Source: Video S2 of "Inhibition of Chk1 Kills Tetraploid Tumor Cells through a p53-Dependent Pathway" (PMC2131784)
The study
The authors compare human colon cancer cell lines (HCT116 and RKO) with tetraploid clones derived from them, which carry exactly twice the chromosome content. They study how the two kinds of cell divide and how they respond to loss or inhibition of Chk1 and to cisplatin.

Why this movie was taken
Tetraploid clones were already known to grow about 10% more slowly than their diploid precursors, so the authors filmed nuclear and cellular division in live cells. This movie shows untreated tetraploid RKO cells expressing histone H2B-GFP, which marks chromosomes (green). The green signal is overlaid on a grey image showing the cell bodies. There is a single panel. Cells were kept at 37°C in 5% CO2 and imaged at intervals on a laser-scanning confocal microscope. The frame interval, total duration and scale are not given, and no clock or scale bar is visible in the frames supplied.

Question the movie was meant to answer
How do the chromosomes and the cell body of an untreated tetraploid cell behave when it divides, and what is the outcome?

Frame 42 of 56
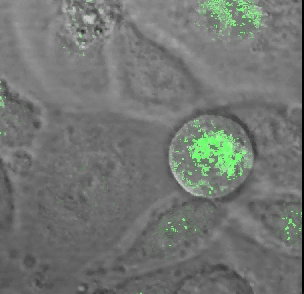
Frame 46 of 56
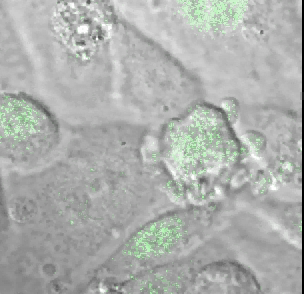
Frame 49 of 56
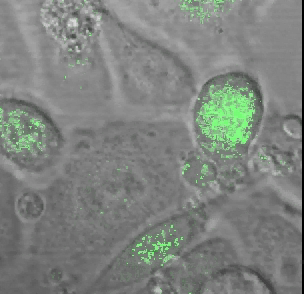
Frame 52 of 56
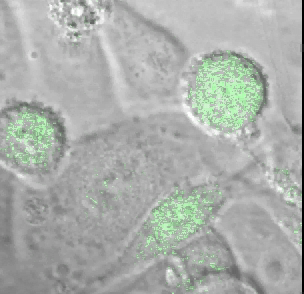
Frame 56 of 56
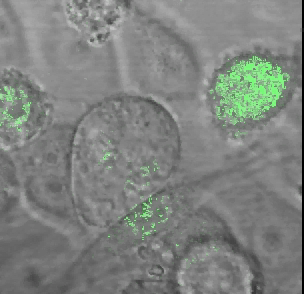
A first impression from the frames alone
Arrested cell elongates, blebs violently, then returns as one round cell with a single broad H2B mass. Frame 43 shows a compact mass. Frame 45 shows an elongated cell with end blebs and two unequal H2B groups, frame 46 a surface covered in blebs, and frames 48-56 one main cell with one broad H2B area. Elongation with polar blebs is typical of anaphase, yet no pair of daughters follows, so an aborted anaphase with furrow failure or regression is possible. That would double an already tetraploid genome. Slippage and death remain open, since the cell does not respread before the movie ends.

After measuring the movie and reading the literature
Aborted division: one cell blebs, stays single
A cancer cell with a doubled genome rounds up to divide, stalls, boils with surface blebs for a few frames and then rounds up again as one cell; the authors' own video caption already describes this as an aborted division leaving a single daughter.

What decides between the readings could not be tested: the movie has no membrane, envelope or caspase marker, no z-stack, and it ends while the cell is still round. The claim below concerns one cell.

A tetraploid RKO cell, rounded for much of the movie, leaves its arrest near the end. In frames 42-44 it is a sphere with one compact H2B mass. In frame 45 it is stretched, with blebs at both ends; in frames 46-47 its surface boils with blebs; by frame 48 it is smooth and round, and it stays single to frame 56. The long-to-short spread of H2B is 1.34 in frame 45 against 1.07-1.18 just before. GFP in the surrounding ring rises to about 15% in frame 46 and falls by frame 50, although one unblebbed frame (33) also scores 10%.

Two details in the first reading need correction. Two unequal H2B groups are also present in frame 34, when the cell is round, so the split does not show anaphase. And the breadth of the later H2B area is exaggerated by display rescaling; in dark frames alone it still grows from about 2,200-2,300 to 3,692 px, as decondensation would give (inference).

The best explanation is abortive mitotic exit, about 70%. Of three exits in S2, two gave two daughters and this one did not. In S1 one untreated round cell blebs violently and a paired-nuclei cell follows, but smaller cells appear too, so the match is partial. Against a special role for blebbing, the S2 neighbour and an S1 pair bleb and still divide. Whether chromosomes separated and rejoined or never separated is undecided; no furrow is visible. Death (about 20%) is less likely because the beaded chromatin of dying S5 daughters is absent, but the cell never respreads. Loss of a second daughter (about 10%) is not excluded: relative H2B falls from a median of 2.78 to 2.05, with overlapping ranges and a clipped signal. Genome doubling is therefore unsupported by measurement.

The paper already reports the outcome. The S2 caption calls it an aborted cell division leading to a single daughter cell; S1 is captioned with furrow regression and a binucleate cell; the text puts aberrant tetraploid mitoses at 10 to 15%. Fig. 1C reports more binucleated and apoptotic tetraploid cells; Fig. 2 shows Chk1-depleted counterparts. Only the blebbing and clump pattern go unmentioned in the passages read, and blebbing at mitotic exit is established knowledge. The finding is the intended point of the movie and scores low.

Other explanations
1. Mitotic slippage with exit-associated blebbing and no real anaphase. About 35%, counted inside the 70%. For: no furrow, unequal clumps already in frame 34, one compact mass in frame 50. Against: transient polar elongation in frame 45.
2. Early death after mitosis. About 20%. For: violent blebbing, GFP-bearing fragments in frames 46-49, still round and spiky eight frames after frame 48, whereas the neighbour's daughters begin to flatten about five to eight frames after dividing. Against: no condensed bright beads such as the apoptotic daughters in S5; the smooth outline returns and the H2B area enlarges. No caspase or permeability test is possible.
3. A second daughter lost out of focus or as fragments. About 10%. For: GFP-positive debris and a vesicle in frames 47-49; H2B relative to a neighbouring nucleus falls from a median of 2.78 (2.03-3.70, frames 36-41) to 2.05 (1.86-2.45, frames 51-55), which goes in the direction of loss. Against: the ranges overlap, the reference nucleus itself changes, the display is clipped, and no second nucleus-sized body appears.
4. Pure display artefact. Below 3% for the shape change; a real contributor to the 'broad' H2B look.

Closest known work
Nearest, opened: PMC2131784: same movie, same outcome stated. What is left as new is only the description of blebbing and of the two-clump pattern. 
PMC3208627 (passages read): live imaging of induced binucleate (tetraploid) cells including HCT116, on multipolar mitosis and p53; passages returned had nothing on a blebbing exit. 
PMC6274067, PMC7098889, PMC4868679 (abstracts only): slippage after drug arrest returns a cell to interphase without dividing; same fate class, but drug-induced. 
PMC3343085 (abstract only): cytokinesis failure producing polyploid cells after telomere dysfunction.

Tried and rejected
Integrated H2B before and after exit against a neighbour nucleus: inconclusive, trending towards loss (2.78 to 2.05), because the display is rescaled per frame and clipped. Ring texture as a bleb score: failed to flag visible blebs, so not used. Two H2B peaks as proof of anaphase: rejected because frame 34 shows the same in a round cell. Blebbing as a mark of failure: rejected, since dividing cells also bleb. Identity check: between frames 17 and 18 the field changes abruptly and the original cell shifts; brightness (left cell bright, lower cell dim like the earlier spindle-shaped cell) supports the accepted identity, but this is inference. It affects arrest length, not frames 43-56.

